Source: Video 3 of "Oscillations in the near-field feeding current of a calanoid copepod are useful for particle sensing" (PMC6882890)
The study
The authors film untethered adult freshwater copepods, Leptodiaptomus sicilis, caught in Lake Michigan, in water seeded with small particles. They track the appendages and the particles to analyse the flow around the animal, and calculate how a suspended particle moves relative to the water.

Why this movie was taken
It is part of the observations of freely swimming animals seen from several perspectives. The caption says only "Video 3"; the frames look like the paper's dorsal views, but which figure they belong to is unsure. Single panel, greyscale, no fluorescent marker, no treatment. The animal is dark, with its head end and two long antennae towards the bottom; other appendages stick out at the sides. The small dark specks should be mainly the 15 µm tracer particles. Filming was at 500 frames per second in a 125 mL aquarium at 20 °C; the playback sampling is not stated. No clock or scale bar; the body without the tail (prosome) is about 1 mm long.

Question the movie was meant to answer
How do the animal and its appendages move, and what do the particles around it do over the same time?

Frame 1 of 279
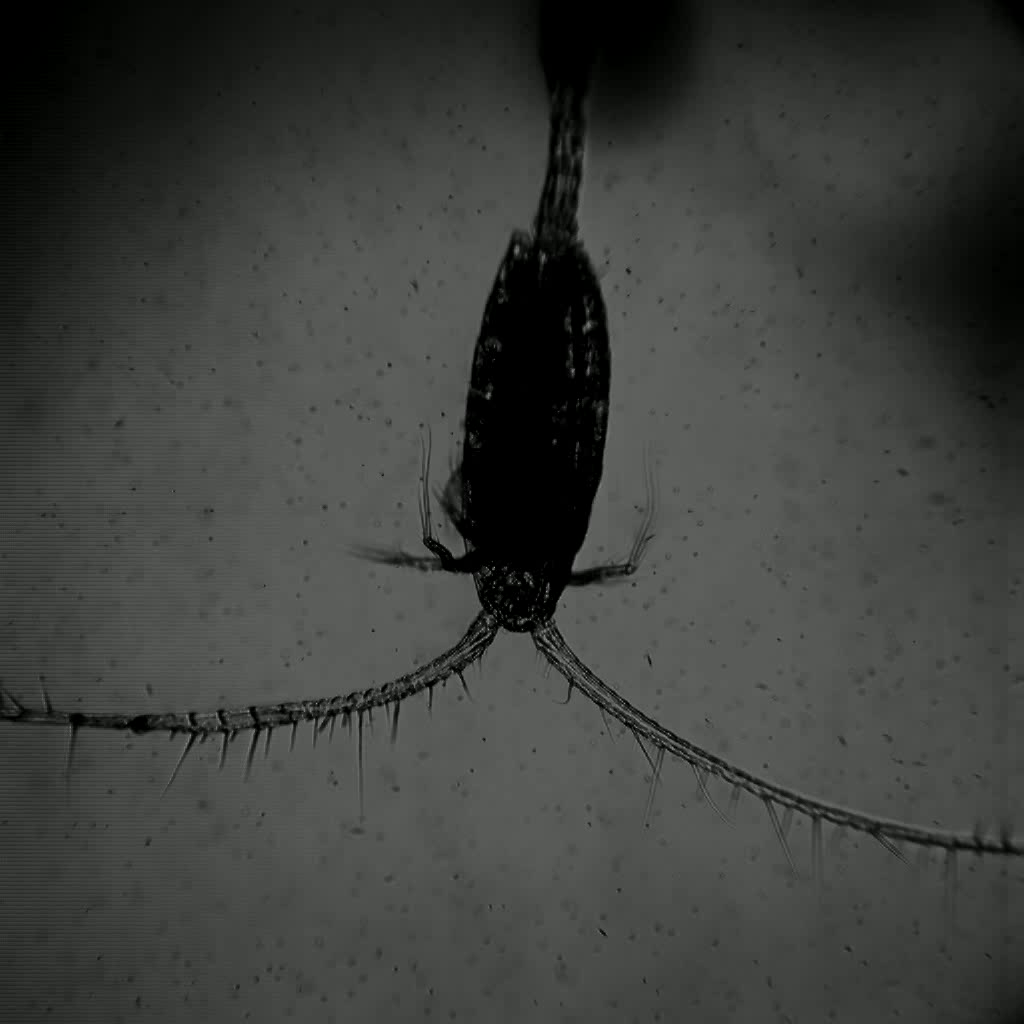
This is an adult calanoid copepod, a millimetre-scale crustacean that feeds by moving water past its head. The two long first antennae (antennules) are held out as sensory arms, and their projecting setae in related copepods detect water disturbance and chemicals. Behind them, the shorter feeding appendages (second antennae, mandibular palps, maxillae and maxillipeds) do the work. In calanoids generally, their rapid, repeated beating draws water and suspended food toward the mouthparts and also helps support a body denser than water. Viscosity matters at this scale, so flow depends on continual stroking, with little coasting. The experiment probes this by following the appendages and tracer particles together, asking how closely particles follow the water.

The animal appears to be in a cruising or feeding posture: its antennules are spread and curved, its tail (urosome) is straight behind the prosome, and it shows no folded-back escape posture. Branched appendages, probably second antennae and mandibular palps, reach out on both sides just behind the head. Some branches are sharp while a setal fan on one side is smeared, which suggests beating, although defocus could do the same. The tracers surround the animal without obvious streaks or accumulation, so a single frame cannot yet show a current.

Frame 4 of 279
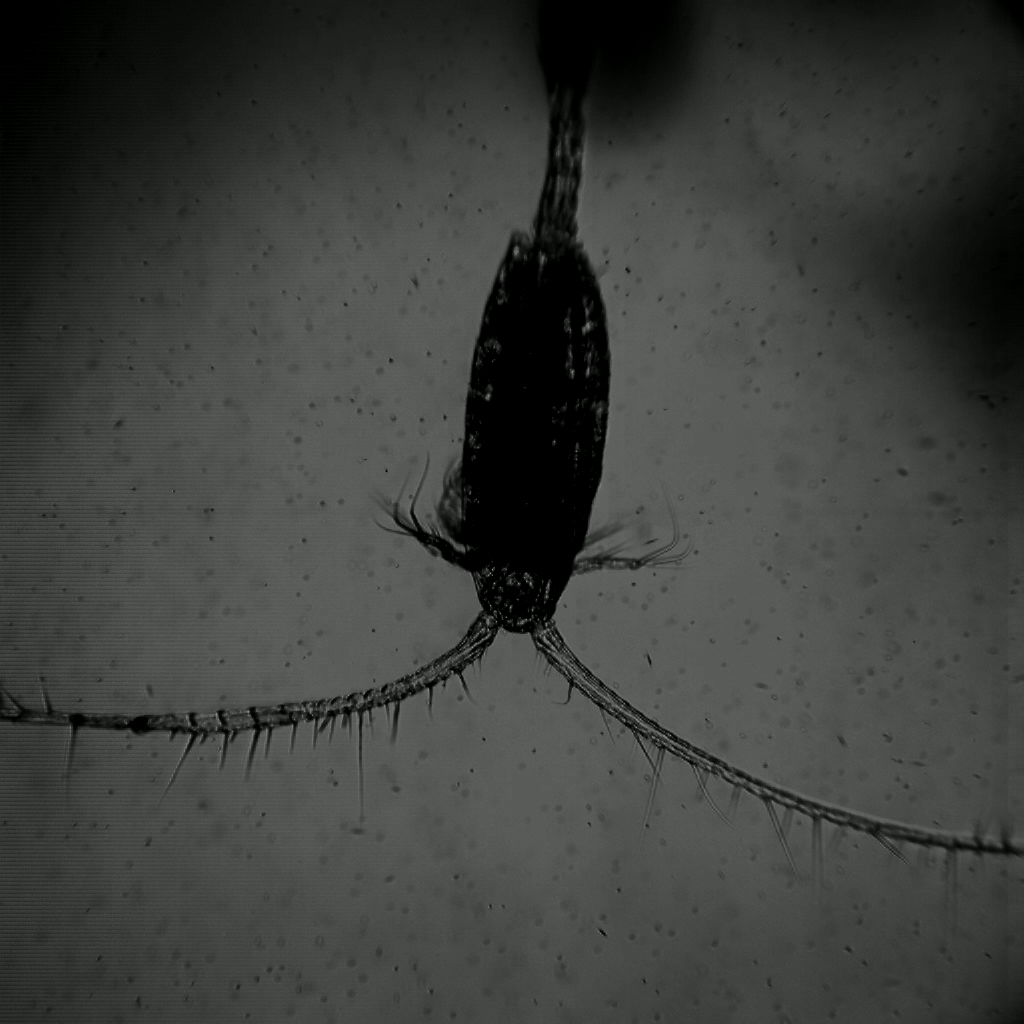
The copepod is beating its feeding appendages on both sides while the rest of the body hardly moves, so the beating suggested earlier is now confirmed. On each side, one branch starts with its long setae folded back along the body, then opens them outward into a loose fan. A second, blurrier branch sweeps tailward from a sideways position, most clearly on one flank. A setal fan against that flank, perhaps a maxilliped or maxilla, also changes shape.

Folded setae reduce drag and spread setae catch more water. The opening branches are therefore probably passing from recovery to power stroke, while the sweeping branches are probably already pushing water tailward. Such asymmetry and staggered timing would produce net flow where viscosity dominates.

The prosome, urosome and antennules barely move, but the fastest tracers beside the trunk slip tailward by about 1% of a prosome length while distant ones stay put. This is a first sign of a current, though a fraction of one beat cannot show whether the movement is kept.

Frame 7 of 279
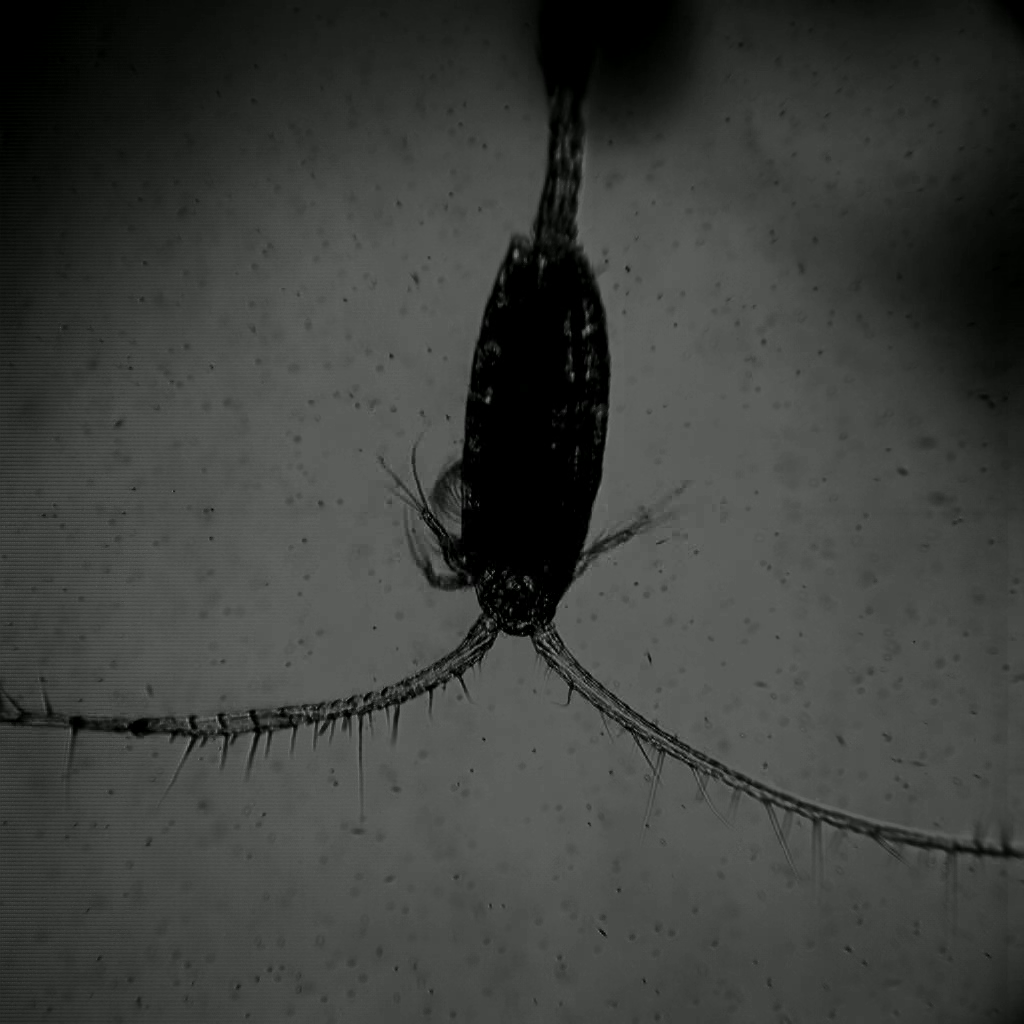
The copepod's feeding limbs are now moving in opposite phases, and the body surges forward with them. On each side, the branch that had just opened swings tailward through most of its power stroke, its shaft nearing the tailward limit. Its long setae, whose tips had curved tailward, straighten as it moves, as expected when drag on a flexible seta reverses.

On the flank where the limbs can be separated, another branch emerges from behind the first and swings headward, its setae trailing in a narrow, curved bundle. This looks like a recovery stroke with reduced drag. On the other side the branches overlap, so their timing is unclear.

The animal gains about 0.8% of a prosome length in these three frames, several times more than in the previous three (near 1.3 mm/s if no camera frames were skipped). The surge coincides with the long branches' sweep, so those strokes probably supply the thrust.

The setal comb against the flank bulges outward and its individual setae become distinct, so its limb is probably moving too. A rod-shaped particle at the limb tips is pushed outward rather than tailward.

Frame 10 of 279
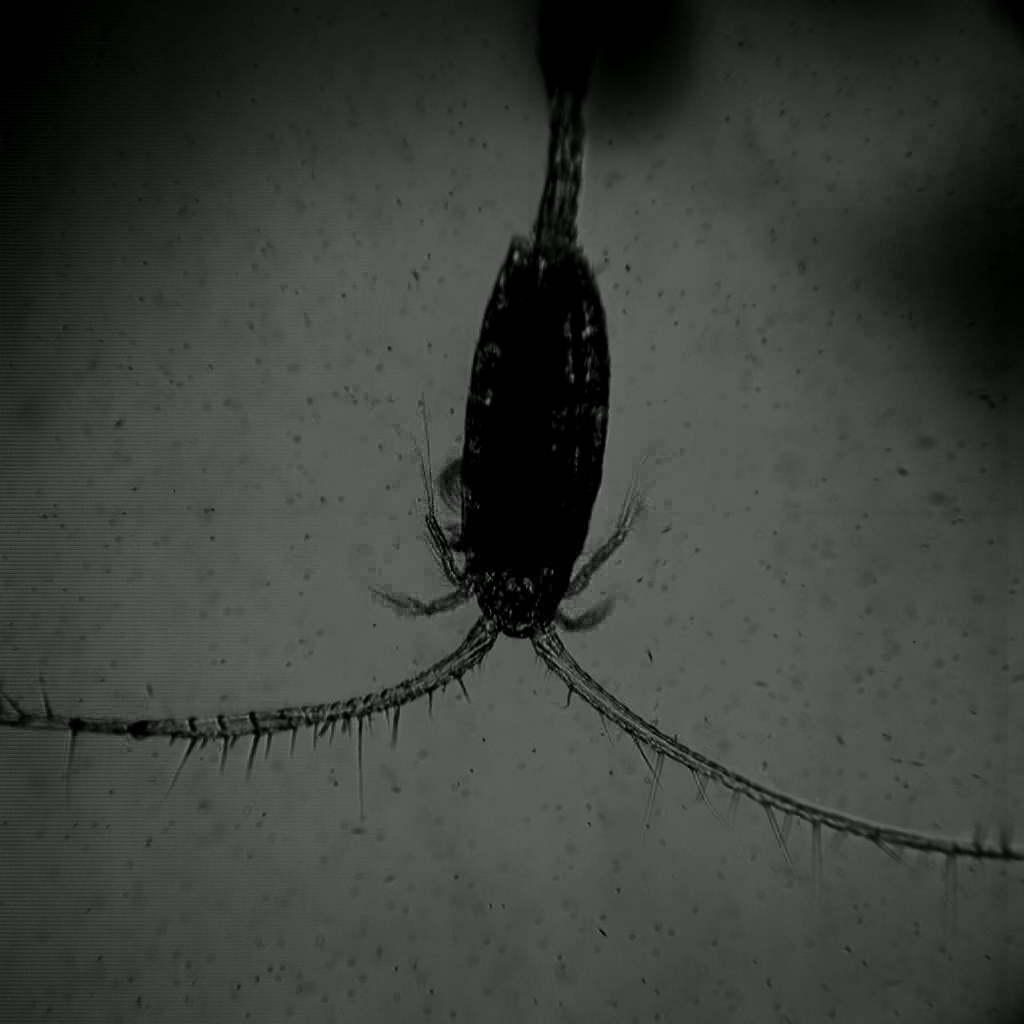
The copepod's longer branches have reached their tailward limit and their shafts are starting back, while their flexible setae are still being carried tailward. The opposed pattern now proves bilateral: on the side where timing was unclear, a second branch emerges from beneath the head and swings outward and headward, matching the other flank. Its short, curled outline could mean it lags its partner or points partly out of the focal plane.

The lag between shaft and setae opens a bend at their joint. On the clearer flank the splayed setae draw together into a narrow, straight bundle, as expected at the start of recovery. The headward-moving branches trail curved setae, probably bent back by drag.

The setal comb on the flank shrinks toward the body, so its limb is probably partway through its own cycle. The body's surge slackens to about 0.5% of a prosome length. A rod-shaped particle at the limb tips now jumps tailward by about 3% of a prosome length, so water there is visibly being driven back.

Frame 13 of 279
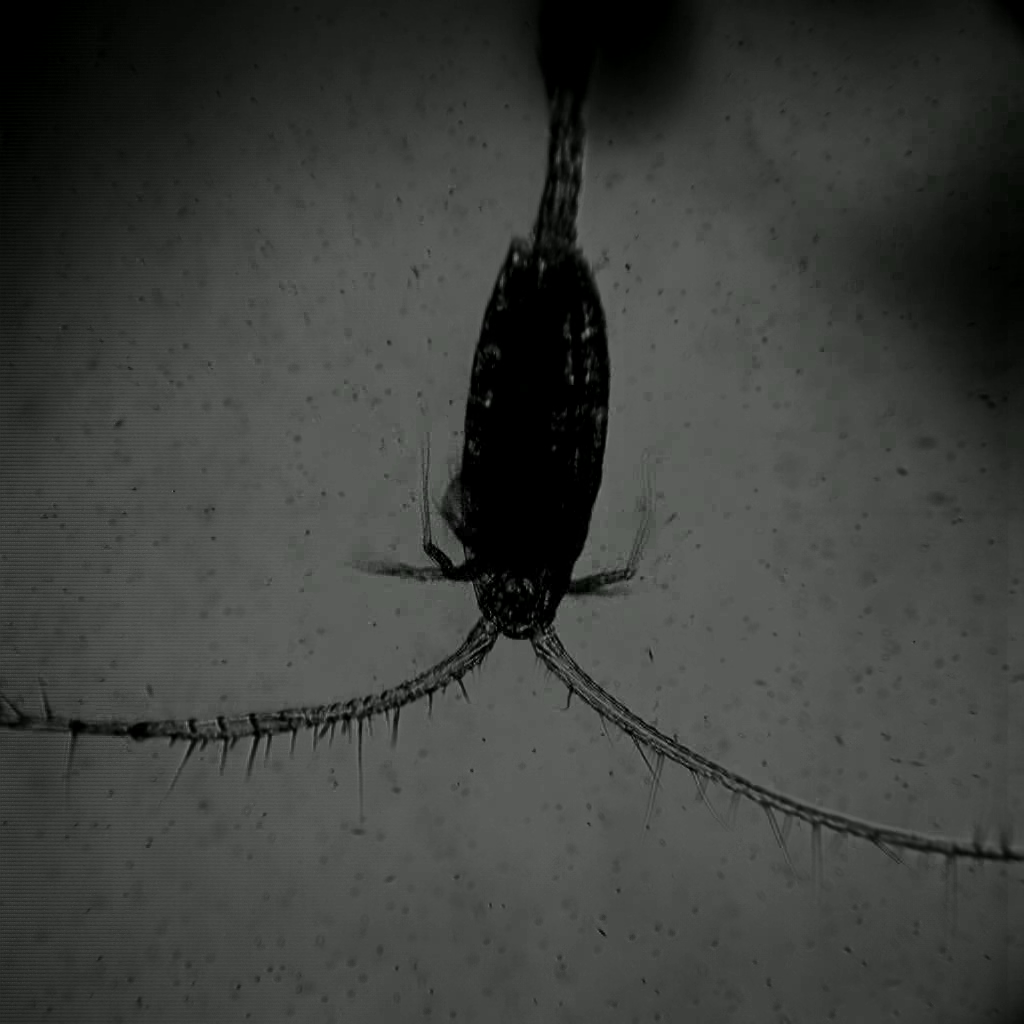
The copepod's paired feeding limbs have exchanged roles. The longer branches are well into their headward recovery, and the shorter branches that had been reaching headward sweep tailward. On both sides the recovering branch bends sharply where its shaft meets its setae, so the long setae trail tailward in a narrow bundle, probably folded passively by drag, limiting the backflow it causes. Its partner straightens from a curled, headward-reaching shape to point sideways, partway through its power stroke. On one flank the two now overlap as they pass.

This posture resembles the start of the movie, suggesting a beat of roughly 12 frames. If no camera frames were skipped, that is about 24 ms, or 40 beats per second, a plausible rate for a calanoid feeding current (*Acartia tonsa* beats near 60 Hz, PMC3356345).

The setal comb shifts headward along the flank. The body has gained nearly 2% of a prosome length over this beat. Tracers beside the trunk have moved tailward by a similar amount, the fastest by about 4%, while distant ones stay put, so one beat already leaves net transport.

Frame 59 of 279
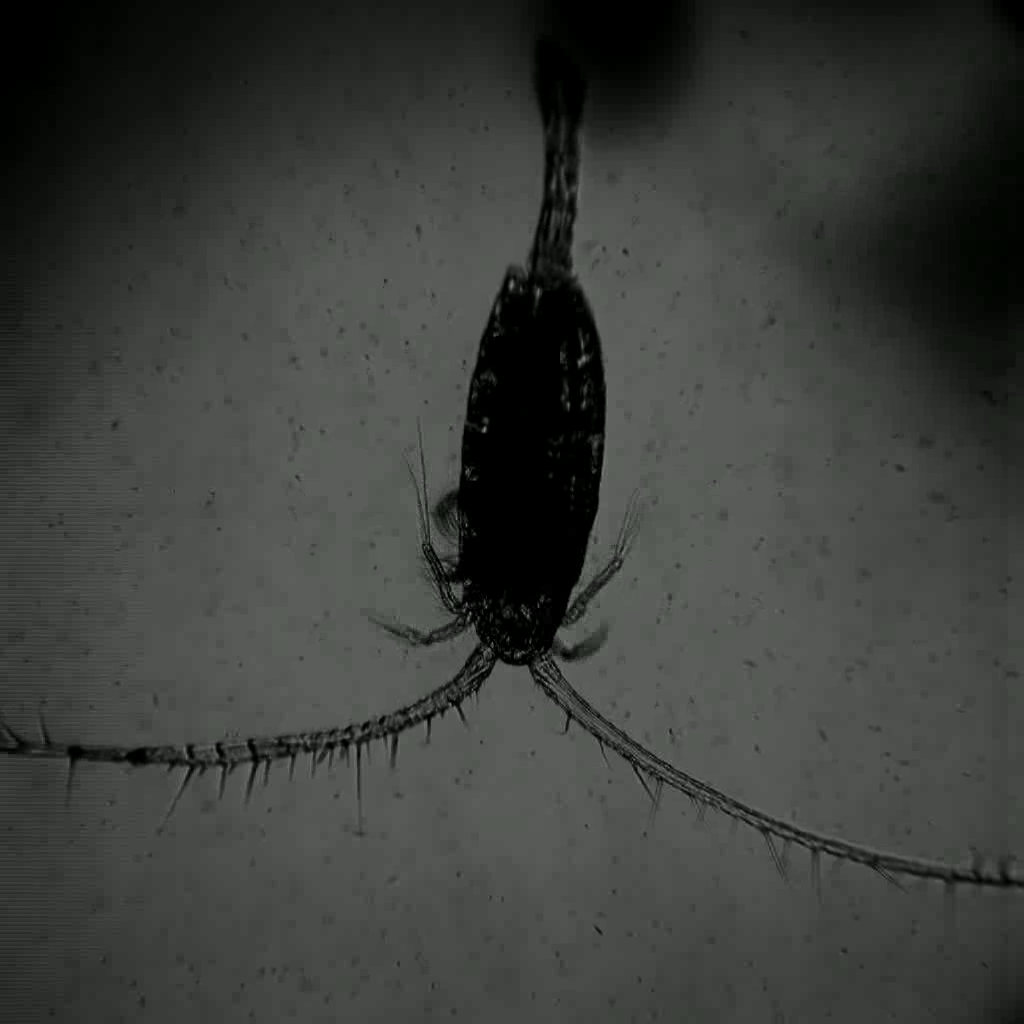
The copepod is cruising slowly head-first while its limbs keep beating. The whole animal has moved headward by roughly 7% of a prosome length with almost no turn, and the antennules kept their spread posture throughout. Tracers far from the body moved little, so the animal is moving relative to the water, not being filmed by a drifting camera.

The limbs return to the same posture after 12 frames, which confirms the earlier period, so nearly four beats have passed. Each beat gains about 18 µm, or near 0.7 mm/s if no frames were skipped. The flank comb also bulges and retracts once per beat, suggesting shared timing.

The feeding current runs alongside. Tracers beside the trunk have moved tailward by about 10% of a prosome length, the fastest by nearly 20%, while several level with the antennules have moved inward toward the animal. A body sinking head-first would drag nearby water with it, so backward-pushing strokes are the better explanation for the advance, though weight may help because vertical is unknown.

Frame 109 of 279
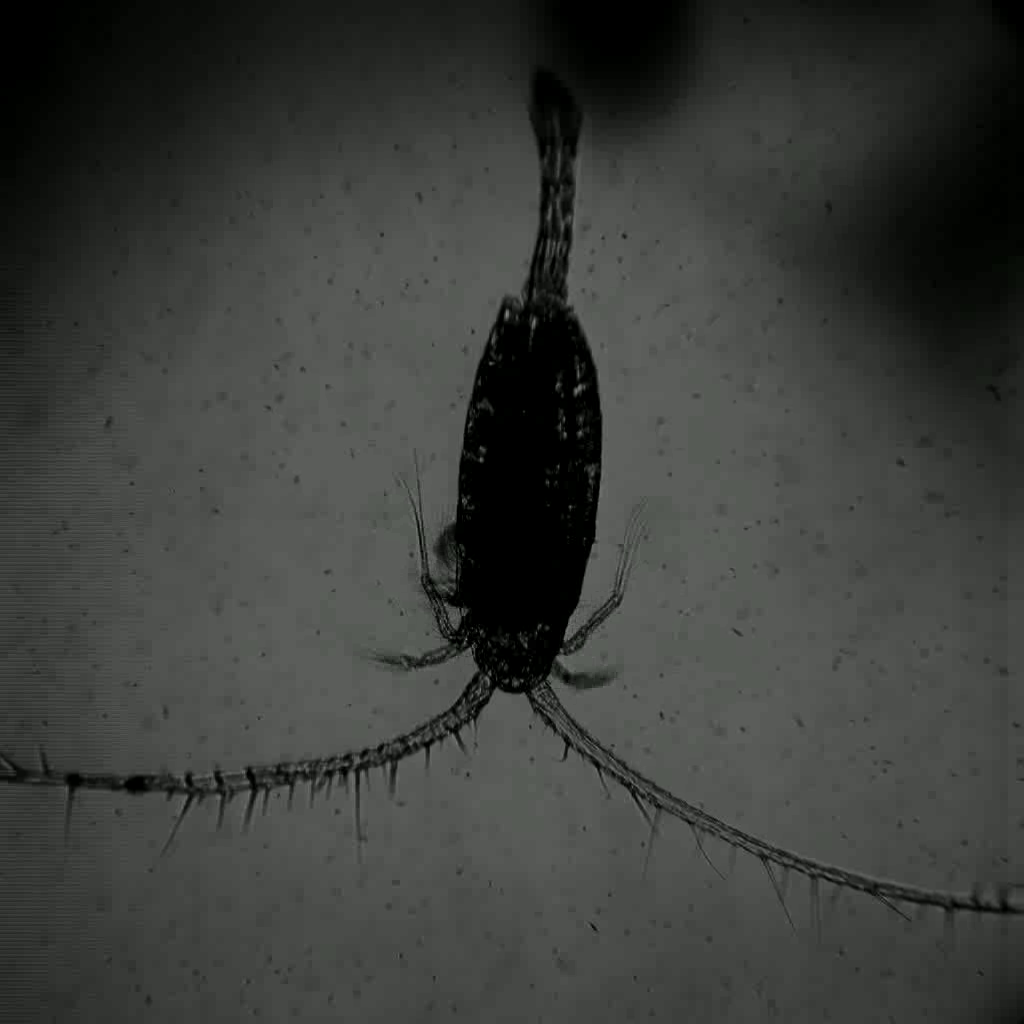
The copepod is holding a steady cruise, with no sign of a hop or escape. It has advanced about 7% of a prosome length headward, much the same per frame as before, so roughly four more beats gained about 18 µm each. Within each beat, though, its speed swings about fourfold, from near 0.35 to 1.35 mm/s if no frames were skipped, peaking during the longer branch's tailward sweep. At a Reynolds number near 1 there is little coasting, so the body surges and slows with its limbs, and thrust, plus any contribution from weight, balances drag only over the whole beat.

The rhythm is stable: the limbs again repeat in about 12 frames, with both sides in step and the two branches on each side alternating. The longer branch recovers with its setae bent tailward, then sweeps tailward and straightens them, while its partner recovers curled beside the head. The flank comb spreads toward the end of that sweep, supporting shared timing.

The antennules move forward without changing posture. Distant tracers barely shift, tracers beside the trunk move tailward by about 10% of a prosome length, and most around the tail drift the same way, as expected of a wake.

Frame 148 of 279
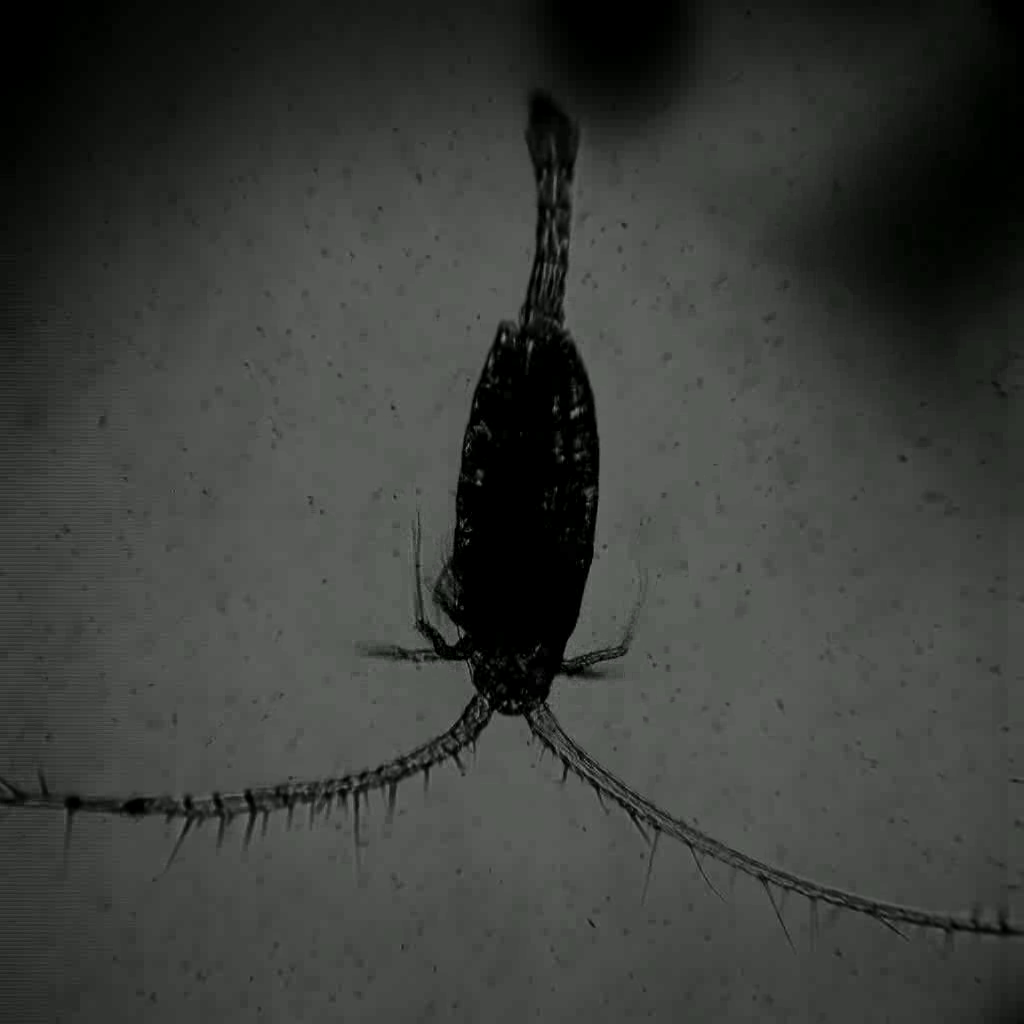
The copepod is still cruising, with its feeding current sustained: water beside the body moves tailward while the animal moves headward. A recognisable speck about one body width out from the flank shifts steadily tailward, by roughly 3–4% of a prosome length in nine frames (near 2 mm/s if no frames were skipped). Tracers along both flanks do the same, by about 10% over the interval and up to 20%, while distant specks barely move. At this distance the tailward flow rises and falls with the beat but does not reverse on average, so alternating strokes probably smooth it.

This weakens passive sinking as an explanation, since a sinking body drags water along with it; the limbs must be pushing water back, though weight may still help. A 15 µm particle should follow this flow closely, but the water cannot be measured independently here.

The animal advanced about 6% of a prosome length in just over three beats, close to the earlier speed. Limbs and flank comb keep their 12-frame rhythm, and the antennules hold their spread posture, with no sign of an escape response.

